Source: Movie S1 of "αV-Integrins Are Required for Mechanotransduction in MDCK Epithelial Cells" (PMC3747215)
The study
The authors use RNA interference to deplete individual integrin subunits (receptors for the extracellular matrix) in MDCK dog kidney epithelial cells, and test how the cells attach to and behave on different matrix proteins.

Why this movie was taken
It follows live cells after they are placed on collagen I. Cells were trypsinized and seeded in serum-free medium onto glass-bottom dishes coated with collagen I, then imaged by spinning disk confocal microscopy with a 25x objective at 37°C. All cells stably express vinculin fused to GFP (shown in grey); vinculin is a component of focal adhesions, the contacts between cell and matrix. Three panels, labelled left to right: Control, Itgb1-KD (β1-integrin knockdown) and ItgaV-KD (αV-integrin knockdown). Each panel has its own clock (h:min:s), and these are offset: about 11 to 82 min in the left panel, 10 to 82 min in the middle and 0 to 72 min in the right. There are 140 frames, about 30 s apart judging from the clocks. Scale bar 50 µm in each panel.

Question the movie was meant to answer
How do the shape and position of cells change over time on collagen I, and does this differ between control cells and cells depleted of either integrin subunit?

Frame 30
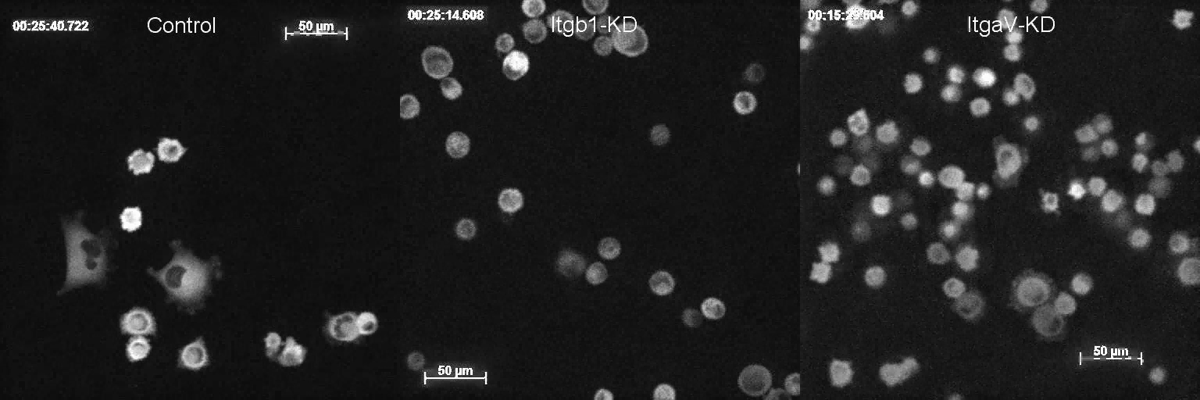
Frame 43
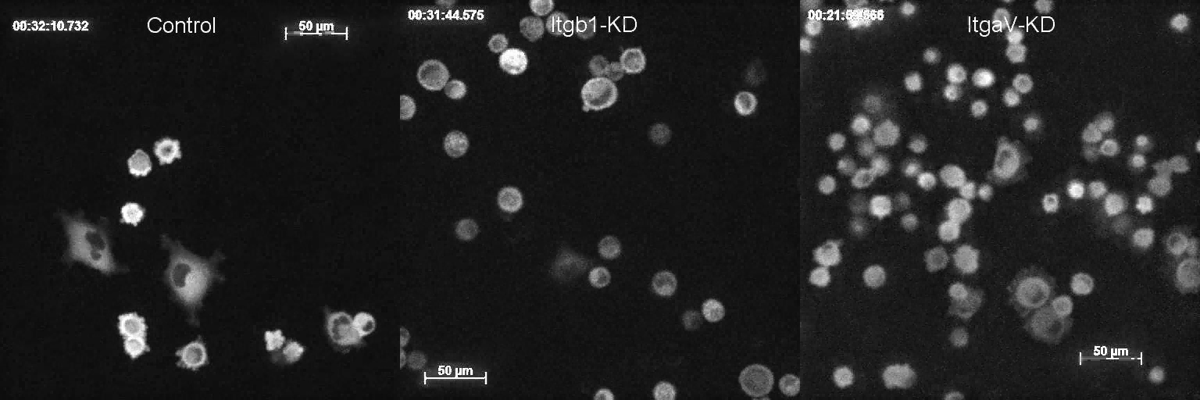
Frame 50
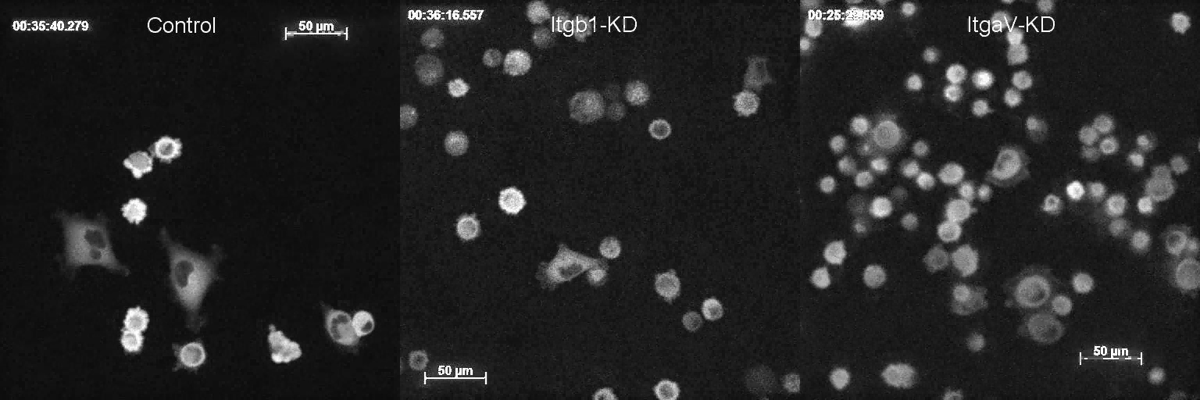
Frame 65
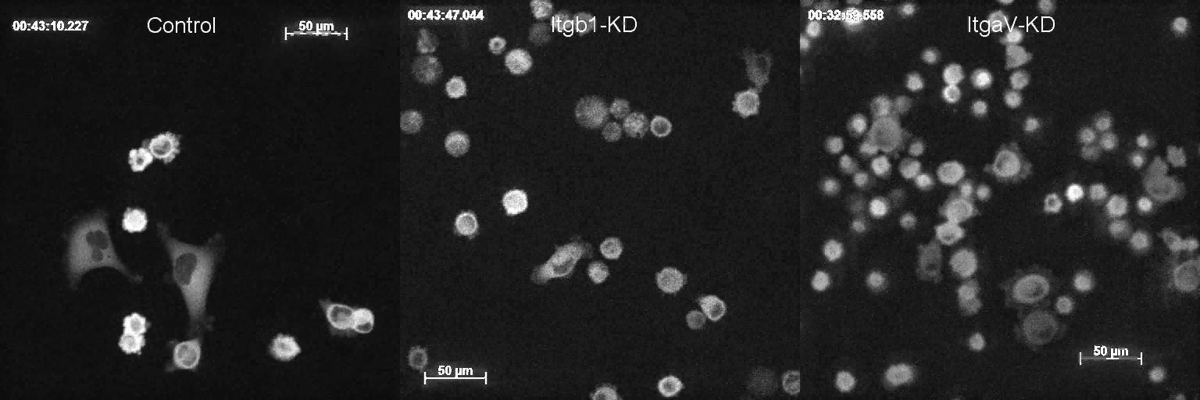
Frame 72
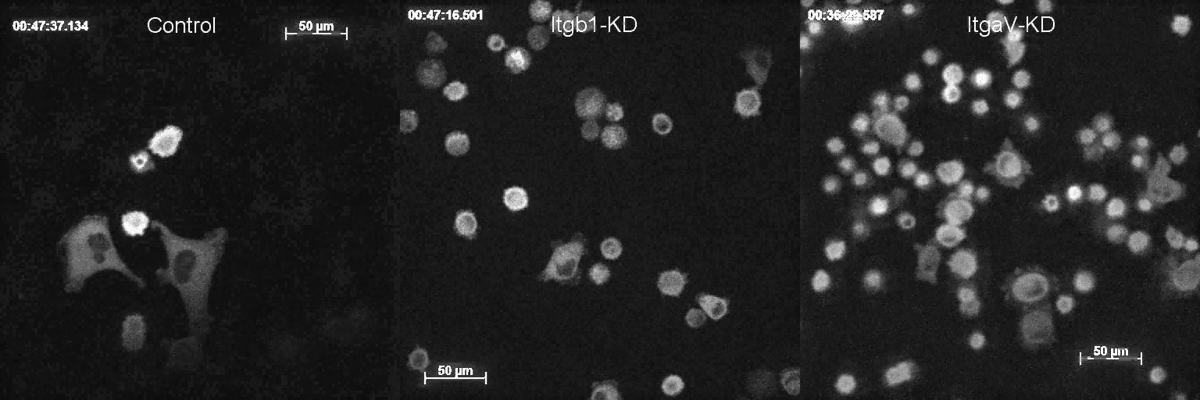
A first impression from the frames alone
ΑV-depleted cells spread, collapse and spread again, and three collapses fall close together. Seen: the small cell flattens near frames 16-20, is a disc by about frame 28, re-flattens around frames 60-76 and is compact by frame 84. The upper-left cell is broadest near frames 64-68, contracts by 72, is spiky at 92 and rounded at 108, then re-spreads from about 120. The ragged cell becomes a star by 84-88, rounds by about 100 and is angular again by 130. All three give up area within roughly frames 72-100. Inference: these cells can start flattening but cannot stabilise it, so the defect may lie in adhesion maintenance rather than initiation, with contractility repeatedly winning. The near-coincidence could be chance, or a shared trigger such as light dose, temperature or the disturbance around the clock gap near frames 80-84. The right-hand cell and the central skirted cell did not collapse, which argues against a purely global cause.

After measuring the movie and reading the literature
Some αV-depleted cells flatten, round up, flatten again
In one movie, five of nine flattened kidney cells lacking the αV integrin pulled back and two clearly flattened again, much as the authors describe for the cell edges; the timing may be chance, and one control cell also pulled back.

When MDCK cells land on collagen I they push out lamellae and, if adhesions mature, stay flat. The first reader noticed three αV-depleted cells that flatten, collapse and try again, with collapses close in time.

What is missing comes first. No test here reaches cause: there is no basal-plane record of many cells, no contractility drug and no live rescue. Whole-cell cycling of αV-depleted cells did not repeat in either TIRF movie (0 of 2).

What is seen: of nine αV-depleted cells followed by eye, five retract, two of these clearly re-spread, one partly, and four stay flat. The small cell runs 872, 492, 962 and 406 pixels at frames 20, 28, 68 and 80, the last perhaps trimmed. The isolated ragged cell falls from 1479 to 516 pixels, leaving thin tethers, but regains only about a fifth of the loss. The upper-left cell loses its skirt from about frame 68, is round by about 100 and angular again by 122; its collapse is seen but not measured. The panel was refocused between frames 80 and 81, yet all three were already changing.

The near-coincidence is weak. Three onsets fall within about ten frames. Chance gives that in 8% of runs if only the first reader's four events are counted, and in 30% with all six that I found. A shared trigger is neither needed nor excluded.

Nor is the behaviour exclusive to αV loss. Among four flattening control cells, two hold, one loses a clear lamella at frames 16-36 and one loses about 20% before spreading. A cell re-spreads where the retracting one was, but two cells touch there and identity is uncertain. A β1-depleted cell collapses and re-spreads in TIRF. Five of nine against one or two of four cannot separate the genotypes.

The interpretation, that cells start but cannot stabilise spreading, is partly supported, mainly by the paper's own short adhesion lifetimes and normal initial adhesion force. Most αV-depleted cells in this field never flatten, so maintenance is not the whole defect.

The source paper already states 'continuous protrusion-retraction cycles', the stabilising role of αV and transient flattening. Talin-null fibroblasts likewise separate starting to spread from maturing adhesions. What remains is a small single-cell description of a reported behaviour, and a caution that a control cell retracts too.

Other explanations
1. Ordinary trial-and-error spreading after trypsin in serum-free medium, in any genotype: about 30%. For: 1 clear and 1 mild control retraction of 4 judged, and β1-KD cycling. Against: two control cells spread and hold; the paper's population areas differ strongly. 5 of 9 against 1-2 of 4 cannot separate the genotypes.
2. Focus or contrast artefact at frames 80-81: under 5% for the events themselves. Against: earlier onsets, gradual course, tethers.
3. Shared trigger: about 5-10%, untested. For: three onsets within about 10 frames, 8% by chance if only the first reader's 4 events count. Against: 30% with all 6 events; 4 of 9 cells do not respond.
4. Rounding for division: under 5%. The ragged cell becomes round and bright, but no division is seen.
5. Pushing by neighbours: perhaps 10% contribution for the small and upper-left cells, which touch others; not for the isolated ragged cell.
These overlap and are not meant to add to 100%.

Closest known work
PMC3747215 (source, opened, read in part) is nearest: same cells, states protrusion-retraction cycles, transient flattening and the stabilising role of αV. Left as new: only that in this movie retraction can reach whole-cell rounding with later re-spreading (2 clear cells, 1 partial), and that a control cell also retracts.
PMC4749545 (opened, passages read): talin-null fibroblasts with Mn2+ start isotropic spreading without focal adhesions. Same: starting to spread is separable from adhesion maturation. Differs: fibroblasts, fibronectin, talin loss; no repeated cycle in the passages read.
PMC5290147 (abstract only): αV integrins signal to α5β1 to strengthen adhesion; fibroblasts on fibronectin, first 120 s.
PMC3086868 (abstract only): low-adhesion keratocytes are small and round with variable protrusion and retraction; no knockdown.

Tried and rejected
Automatic watershed tracking failed for the upper-left, right-hand and central cells (jumps); for these I relied on the crops. Hand-seeded areas of the upper-left cell were usable only from frame 82. Refocus artefact: rejected, because losses start earlier and tethers are visible. Shared trigger: not needed, but not excluded; the chance estimate runs from 8% to 30% depending on which events are counted. TIRF movies as repeats: came out negative, with too few cells. A retraction rate per genotype was not attempted: 9 against 4 cells, chosen by eye, with control focus drifting until frame 72.

